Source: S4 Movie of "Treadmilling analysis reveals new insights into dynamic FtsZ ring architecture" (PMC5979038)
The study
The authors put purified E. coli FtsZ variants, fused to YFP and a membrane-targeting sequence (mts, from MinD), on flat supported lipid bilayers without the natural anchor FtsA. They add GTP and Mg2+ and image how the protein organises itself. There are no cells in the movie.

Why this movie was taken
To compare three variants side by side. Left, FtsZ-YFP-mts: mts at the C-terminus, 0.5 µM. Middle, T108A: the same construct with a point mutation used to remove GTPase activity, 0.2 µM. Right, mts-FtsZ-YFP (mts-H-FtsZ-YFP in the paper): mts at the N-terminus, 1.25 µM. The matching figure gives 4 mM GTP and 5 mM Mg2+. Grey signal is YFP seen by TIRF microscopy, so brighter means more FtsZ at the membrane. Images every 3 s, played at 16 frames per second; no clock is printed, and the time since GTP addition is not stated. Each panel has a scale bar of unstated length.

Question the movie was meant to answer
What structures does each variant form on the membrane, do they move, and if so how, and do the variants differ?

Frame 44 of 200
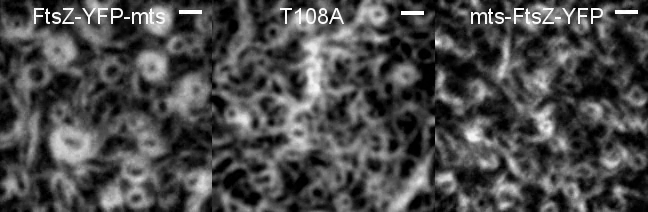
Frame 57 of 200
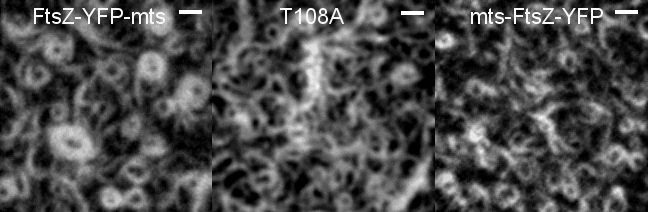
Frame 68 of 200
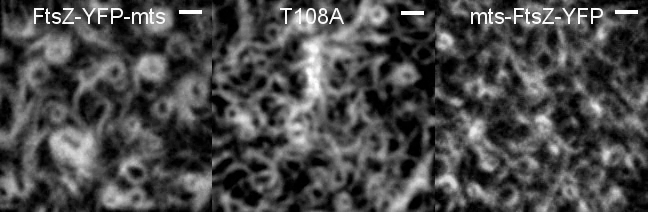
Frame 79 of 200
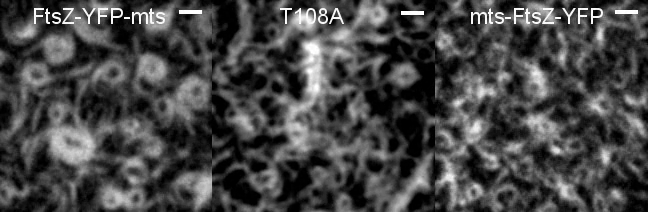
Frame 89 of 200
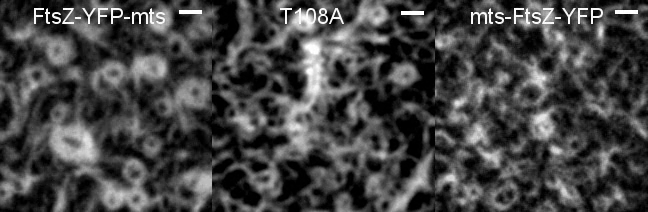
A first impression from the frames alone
Neighbouring FtsZ-YFP-mts rings seem to swap dominance. At frame 44 one ring is large and bright and its neighbour is small and faint. Around frames 86-97 they are similar and nearly touching, and by frames 109-126 the neighbour is the larger, brighter one. This looks like competition for filaments or subunits between adjacent vortices. Two rings circulating in the same sense have opposed flows where they meet, which could let one strip filaments from the other. The notes do not describe this exchange; direct transfer is an inference.

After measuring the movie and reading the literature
Two neighbouring FtsZ rings swap size; cause unproven
One pair of adjacent rotating rings of a bacterial division protein trades places in brightness over about four minutes, but the small ring did most of its growing before the big one lost much, and whether the two rings affect each other could not be tested directly.

What cannot be tested comes first: nothing in these files can follow material from one ring into another, so the cause of this exchange stays open. The exchange itself is real, in one pair. In the FtsZ-YFP-mts panel two clockwise vortices hold position about 40 pixels apart while the left doubles (44 to 99 units) and the right falls by a third (116 to 77) between frames 41-50 and 117-126. It holds in 12 of 12 measurement settings, with crossover at frames 99-120. Panel signal is steady, without saturation in sampled frames.

The timing argues against the right ring being the source of the left ring's growth. By frame 90 the left ring had made 70-74% of its gain and the right at most 43% of its loss, in 12 of 12 settings. In that period the left ring carried a spiral arm facing away from its neighbour and its left wall ran upward, as clockwise treadmilling requires. Timing does not exclude that the grown left ring then harmed the right one.

The wider tests do not establish competition. The pair's correlation, -0.90, is fourth lowest of 78 pairs, but near pairs average +0.04 and far pairs -0.04. In S1, with 222-232 rings per window, none of six windows shows significant neighbour anticorrelation; the test would mostly catch swaps in 20% of rings, not rare ones. Some results lean the other way. Among 13 rings in this panel, 3 of 10 close pairs joined a grower and a loser against 1.26 expected (P = 0.10). One late window gave -0.45 (P = 0.016 uncorrected), and the pair's summed signal changes little.

One lane reversal was seen between the rings. It first runs upward, along the right ring's side. At frames 105-120 its upper part runs downward at about 2.5 pixels per frame, near 36 nm/s if the bar is 1 um, while its lower part still runs up; the published treadmilling speed is 34 nm/s. The right ring's arm then disappears. This may have helped its late decline, but it came after most of the left ring's growth, and the stream came from above.

The paper describes early rings opening and fusing and mature rings as quasi-steady rotors; its matching figure shows single rings. The nearest later work, with FtsA as anchor, reports rings lasting 5-6 minutes and interconverting with bands. Vortex growth and decay is thus of a known kind; what remains is this one pair. Two-colour or photoconverted rings, and many pairs at 3 s or faster, would settle it.

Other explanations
1) Late capture or diversion of a shared filament lane, or suppression of R by a grown L: about 33%. FOR: the gap lane moves up at frames 30-50 (about -1.1 to -2 px/frame), as R's left side needs. At frames 105-120 its upper part moves down at 2.5 px/frame (correlation 0.87; about 36 nm/s if bar = 1 um), its lower part still up at -0.7 to -1.7. R's lower-left arm falls 55 -> 23 -> 0 in frames 101-130. Items (a)-(f) above. AGAINST: 1 of 1 lanes analysed; lane speeds at other times are small or inconsistent between lags and the lower lane reads both ways; the reversal follows most of L's gain; the downward stream comes from above, not from R.
2) Direct stripping of R's filaments by L as the source of L's growth: about 8%. FOR: a bridge joins the rings at about frames 116-128. AGAINST: timing (12 of 12 settings); no R-to-L flow was measured.
3) Depletion of the shared soluble pool: about 3%. Would affect distant rings alike; panel signal is constant.
4) Artefact (scaling, drift, bleaching, mistaken ring identity): about 1%.

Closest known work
Nearest: PMC10709145 (opened, passages). FtsZ anchored by FtsA; rotating rings persist about 5-6 min, consist of transiently interacting filaments and interconvert with moving bands; ring lifetime measured. Same: finite-lived vortices exchanging with streams. Differs: FtsA anchor; neighbour-to-neighbour exchange absent from the passages read. What is left as new: one measured pair in which one ring grows as its neighbour declines, with one lane reversal between them.
PMC5979038 (source, opened): same movie; opening, closing and fusion in early rings; no pair exchange.
PMC11473364 (opened by keyword): treadmilling filaments running into others stop growing and dissolve; a possible cause of loss in an opposed lane, not about vortex pairs.
PMC7320174 (opened by keyword): same construct family, speeds; no pair exchange in the passages.
PMC6016244 (opened by keyword): ZipA-anchored swirls; no pair exchange in the passages.
PMC3253673 (not opened; abstract opening only): simulated filament-motor vortices.

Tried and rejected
Automatic ring-pair test, main panel: run three times because the scale bar was first misread as 34 and then 17 px; the final run used 23 px. It does not pick up R reliably (nearest detections up to 18 px off), so it does not test this pair. The misread-scale runs are discarded, including a first-window value of -0.37, P = 0.03 and a -0.92 bin of 10 pairs.
S1, first version (relative change): -0.06, -0.08, -0.09 in three windows, P 0.076, 0.028, 0.016; with the final settings (absolute change, 1.2-2.0 um) the lowest was -0.07, P = 0.084, and one window was +0.19.
Positive control: swaps imposed on measured change values, not on pixels, for 20% of rings gave -0.07 to -0.25, below or at the permutation 5th percentile; 10% was missed in 2 of 6 windows (-0.04, -0.05). Rare swaps could therefore be missed.
Lagged derivatives of L and R: -0.77 at +10 frames (L's rises before R's falls, consistent with L suppressing R) but also +0.75 at -40; traces too short and smooth to weigh.
The F-K pair is a slow rise beside a steady disappearance, and E-R overlaps with R's decline mainly after frame 85, so neither is a clean second swap.

